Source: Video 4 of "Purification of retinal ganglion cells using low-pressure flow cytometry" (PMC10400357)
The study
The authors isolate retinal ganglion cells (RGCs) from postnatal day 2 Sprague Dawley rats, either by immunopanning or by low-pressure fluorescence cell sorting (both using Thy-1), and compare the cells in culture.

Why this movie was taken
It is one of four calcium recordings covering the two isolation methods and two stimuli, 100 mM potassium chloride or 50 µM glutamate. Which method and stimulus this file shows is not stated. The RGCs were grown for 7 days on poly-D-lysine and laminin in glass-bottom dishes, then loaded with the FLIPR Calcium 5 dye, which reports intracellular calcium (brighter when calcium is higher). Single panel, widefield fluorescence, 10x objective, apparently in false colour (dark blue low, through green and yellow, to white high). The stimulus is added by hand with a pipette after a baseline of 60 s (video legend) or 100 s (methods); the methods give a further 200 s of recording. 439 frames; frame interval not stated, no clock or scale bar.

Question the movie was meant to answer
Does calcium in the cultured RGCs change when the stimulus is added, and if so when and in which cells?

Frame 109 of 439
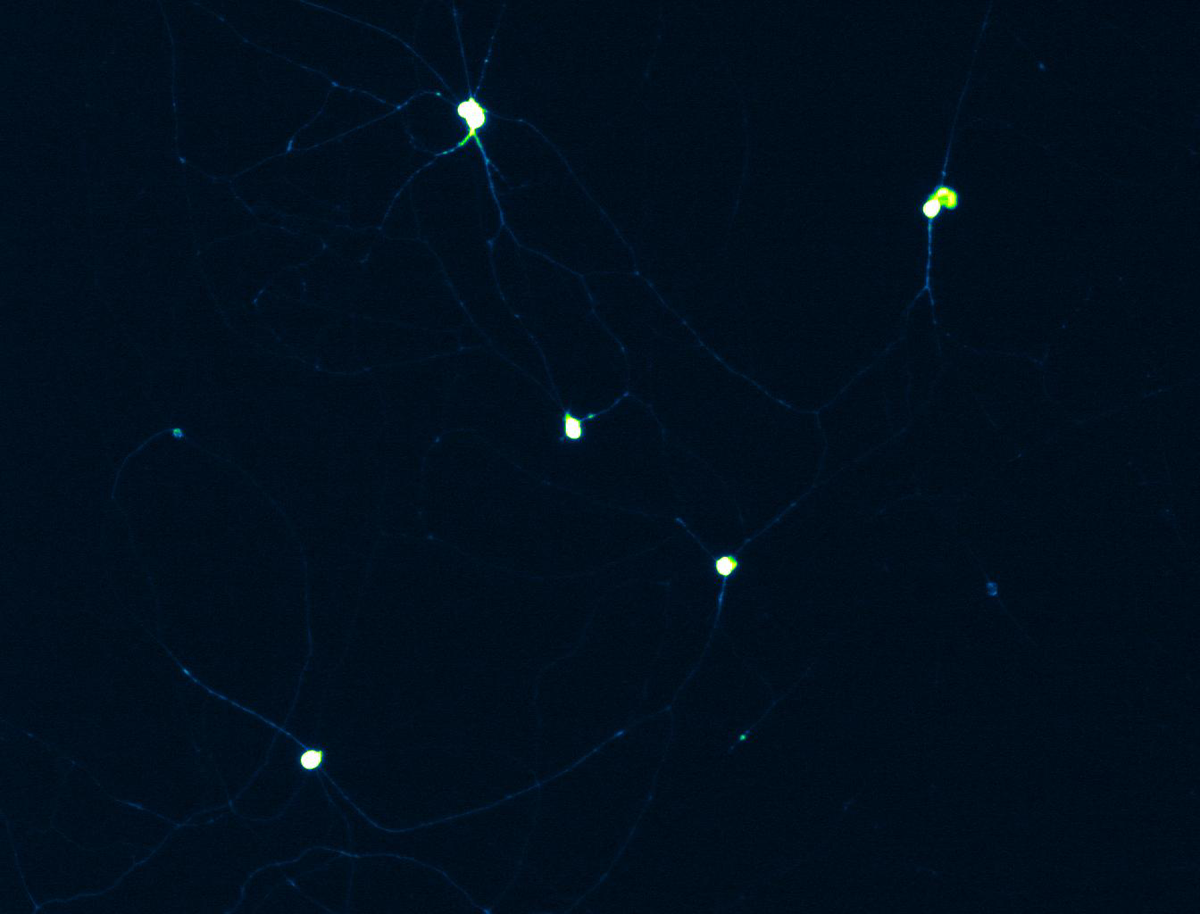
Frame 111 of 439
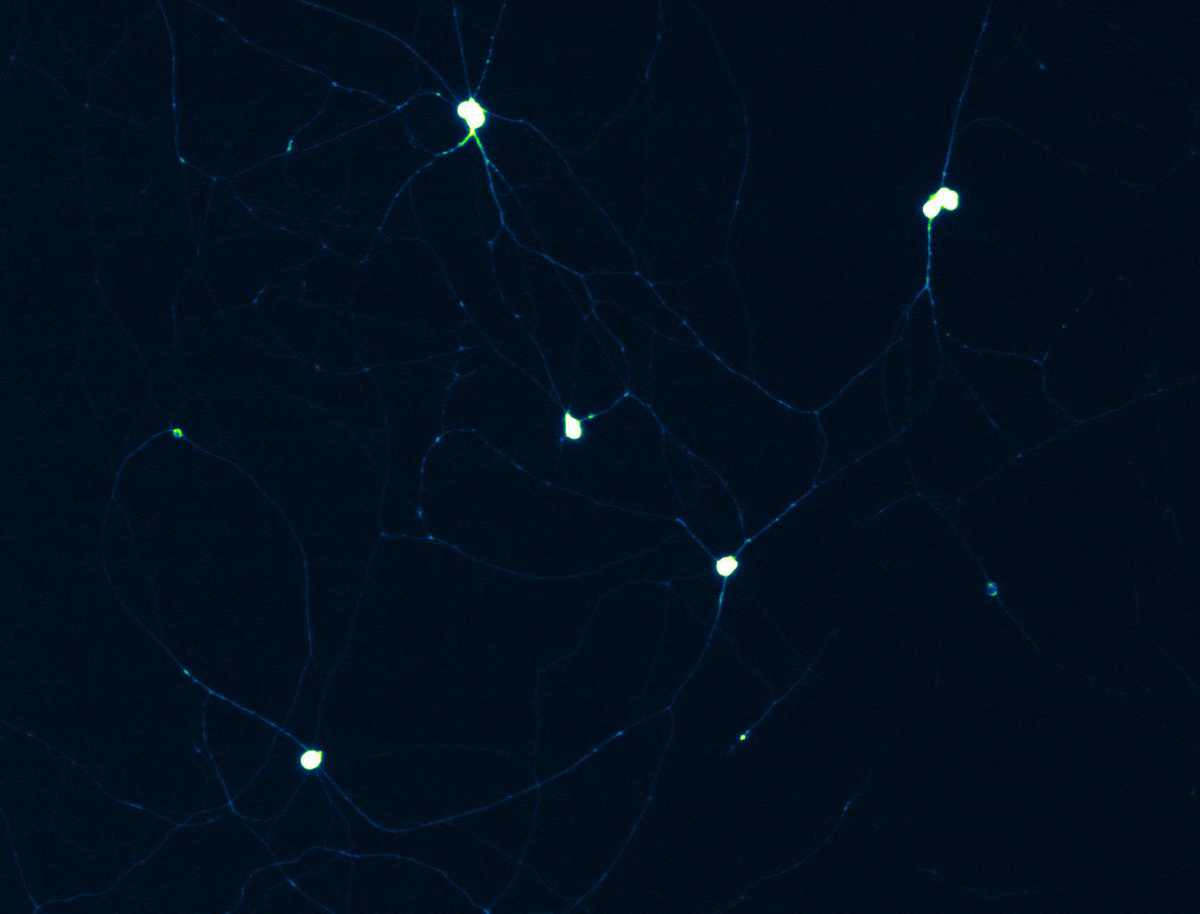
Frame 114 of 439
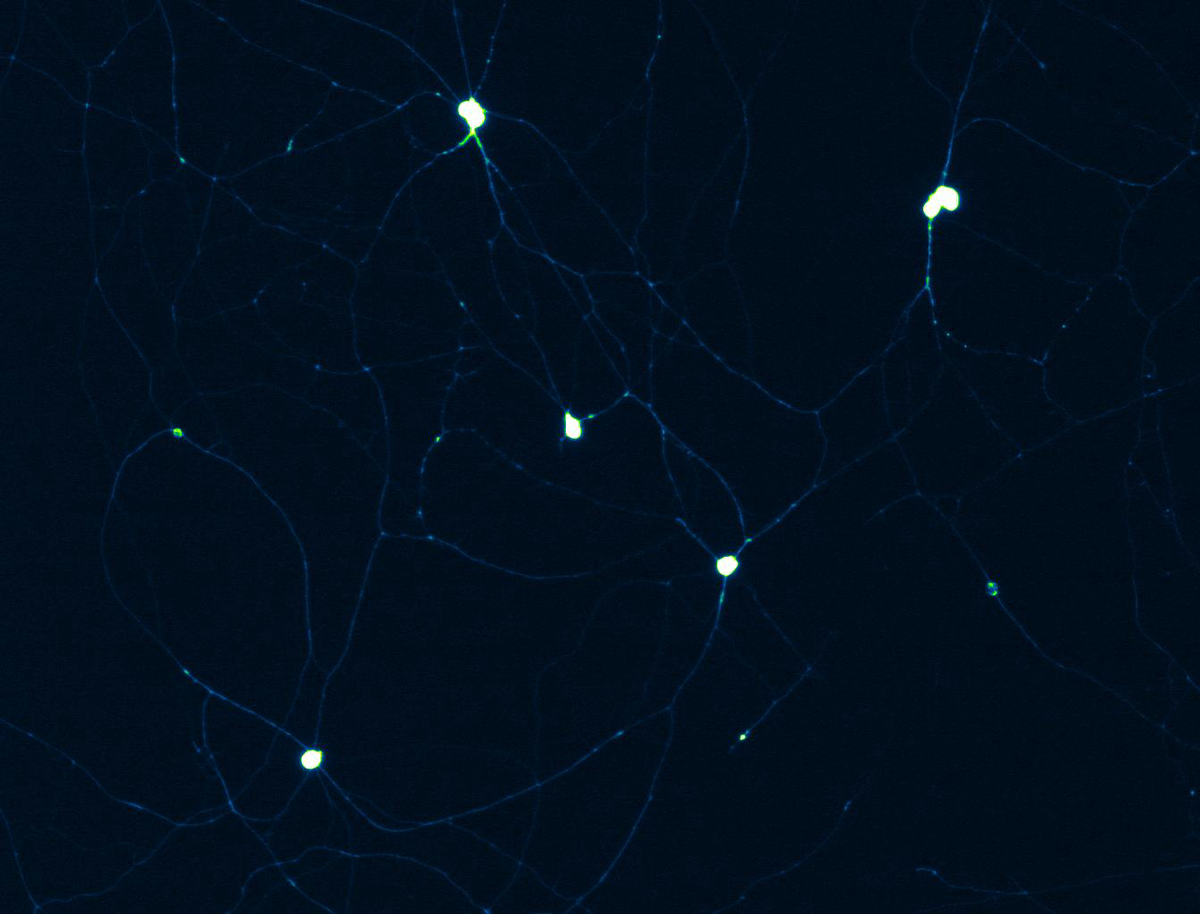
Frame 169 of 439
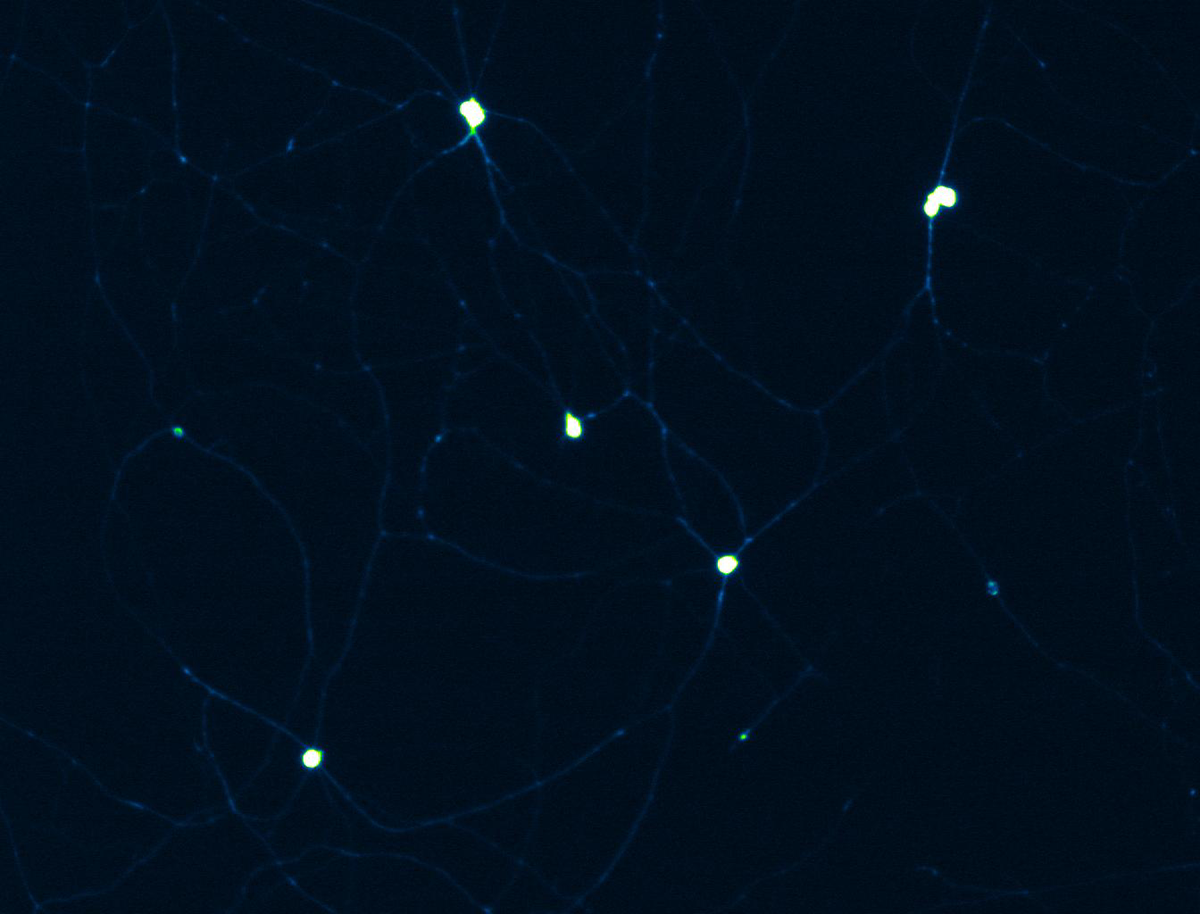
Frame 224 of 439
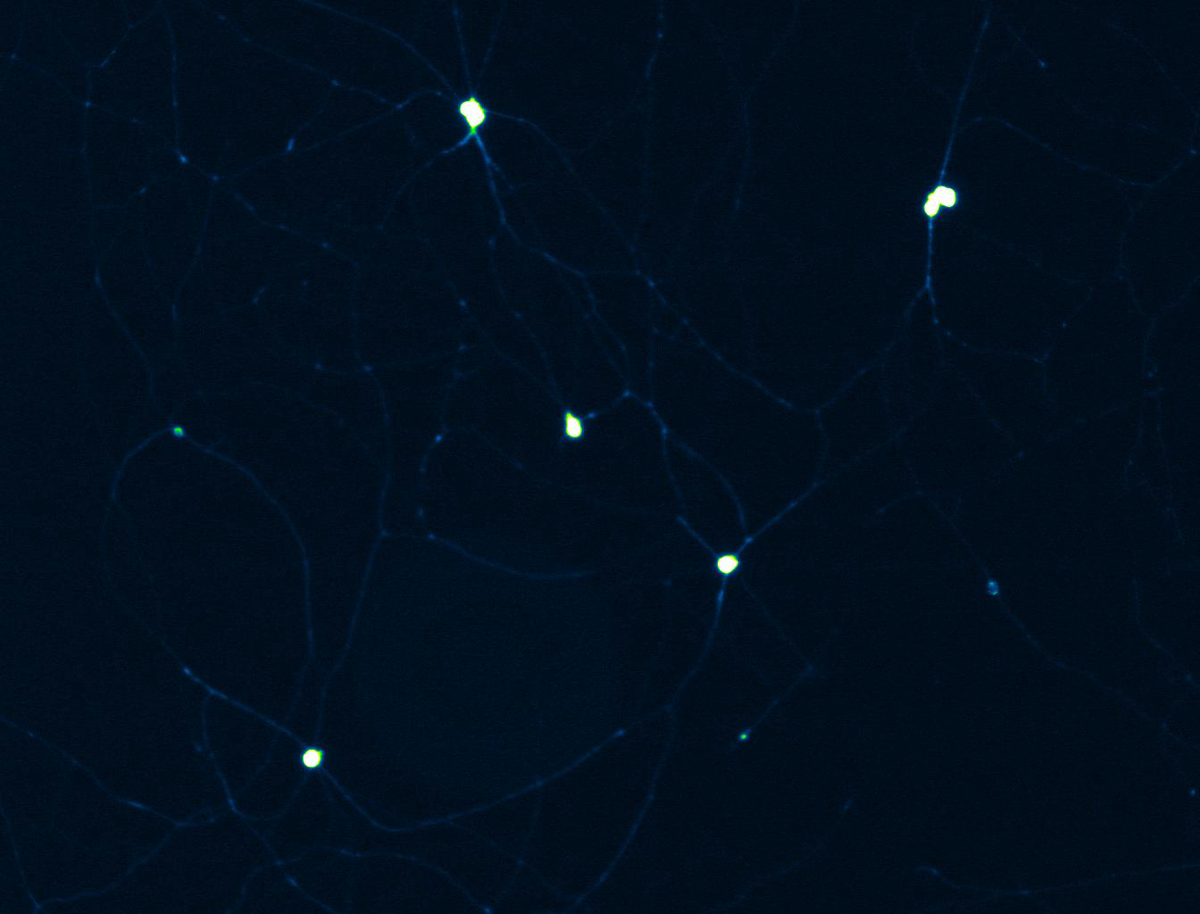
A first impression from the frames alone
A second set of neurites rises late and, at least on the right side, also loses signal sooner. Seen: thin processes nearly absent at frame 111 are visible along long stretches at frames 113-114, while neighbouring branches were already bright. The late processes toward the right edge then fade into the background earlier than the main branches. Established: axonal and somatic depolarisation-evoked calcium signals in rat ganglion cells use different channel types (PMC3885580). Inference: late onset plus faster loss could mark axons or another functional class of neurite. Low dye content could produce both features by a visibility threshold, since a faint process appears last and disappears first.

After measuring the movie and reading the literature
Some nerve fibres light up seconds late
In one recording of cultured retinal nerve cells, at 16 of 76 places where two thin fibres run close together, one brightened more than two movie frames after the other when a stimulus was added; the claim that late fibres also fade sooner did not hold up.

The faster-fading half of this finding fails, the comparison with the other movies does not establish a repeat, and the proposed meaning (axons or a special class of neurite) cannot be tested without markers. What remains is a real late rise in one recording.

When the stimulus arrives, neurites in this field brighten over about five frames, from 108 to 113. Each piece was scaled to its own rise, so brightness should not set the time. The curves still do not overlay, the spread (SD 1.59 frames) far exceeds noise jitter (0.17), and branch-level timing is not detectably related to amplitude (rho -0.14, p=0.30, n=56). Timing is alike along a branch and differs between neighbours at matched distance (0.60 vs 1.28 frames; difference CI 0.42 to 0.92). At 16 of 76 places where two branches lie within 30 px, they differ by more than two frames, the largest pair being taken at each site. Solution reaching that spot cannot alone give both times. Two cautions: the later fibre was the fainter in 10 of these 16, and late fibres rise more slowly.

The fade is different. Signal kept at frame 224 is unrelated to onset (rho 0.03), and late right-hand pieces keep more than early ones (0.47 vs 0.38). Disappearance follows faintness (rho 0.82), helped by defocus. Video 2 alone leans towards late-rise-fast-loss (rho -0.58).

Why are some fibres late? My preferred reading, at about even odds, is that cells and branches differ, on top of uneven mixing, with many late fibres distal or from cells outside the frame. In main, fibres far from visible somata are later and edges are later, but no parent cell can be seen. In Videos 2 and 3 there is no distance trend. Video 3 shows no branch coherence in the matched test, and Videos 1 and 2 have too few pairs. Its one late cable does not prove outward spread: the trend is weak (p=0.12) and shared by its neighbours. In main, 27 of 56 branch slopes point outward, as chance would give.

The paper measured one region per cell and plots no neurite timing. PMC3885580 already reports unsynchronised rises in RGC somata and axon bundles; PMC9795003 reports regional delays in hippocampal neurons. This is a finer map of a known kind, from one field with unknown stimulus and frame time.

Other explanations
1. Faintness: as sole cause of late rise about 0.05 (own-rise-scaled traces differ; 6 of 16 sites have the later fibre not fainter). It does explain when fibres disappear (rho 0.82 with amplitude).
2. Solution arrival and mixing: contributes (edges later; position explains about 9% of variance); as sole cause about 0.2. Fails at meeting sites unless it acts through distant parent cells, or fibres there lie at different heights, which one focal plane cannot tell.
3. Axons or another functional class: test needed is ankyrin-G/MAP2 staining of this field, which cannot be run; the predicted faster decay came out against in main. About 0.12.
4. Outward spread from the soma: about 0.08. Main slopes within branches are balanced (27 of 56 outward, p=0.89; 15 of 23 within 250 px of a soma). The Video 3 cable looked outward by tracing (108.8 to 119.1), but by pieces rho is 0.42, p=0.12, n=15, and nearby off-cable pieces show 0.41, n=13, and another traced fibre gave 106.9 to 112.9 and runs into that cable. Not shown.
5. Focus or drift at addition: about 0.03; step precedes the rise and registered timing is unchanged.
6. Palette non-linearity: sum of RGB is only a proxy; may shift half-rise slightly; hard to make >2 frames between similarly bright fibres. About 0.02.

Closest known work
Nearest: PMC3885580, passages opened. Rat RGC wholemount, 60 mM K+: somata and axon bundles have a similar time course with 'sequential and unsynchronized rising phases'; diffusion from the soma is argued against. Same: RGC processes do not rise in step. Differs: 5 s imaging, bundles, intact retina.
PMC9795003, passages opened: cultured hippocampal neurons, dendrites first, regional delays up to ~1 s. Same: asynchronous regional rise. Differs: other cells, within one neuron, no comparison of meeting neurites.
PMC4583387 and PMC3835735: title and opening only, calcium used along DRG neurites/axons; not opened further.
Left as new: only a neurite-by-neurite timing map in sparse purified RGC culture, from one movie.

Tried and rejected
Dropped after re-checking: 'shared along a branch in all four recordings' (holds in main, absent in Video 3, untestable in Videos 1 and 2); the outward-filling cable of Video 3, whose soma also barely changes in brightness (507 to 510, so its half-rise is meaningless); the count of 80 piece pairs with the later fainter in 42%, replaced by 16 of 76 distinct sites with later fainter in 10 of 16. Also rejected: faintness as sole cause of late rise; a late-rise-fast-loss signature, although Video 2 leans that way; two discrete sets; duplicate frames. A check stopped on memory after the palette check.

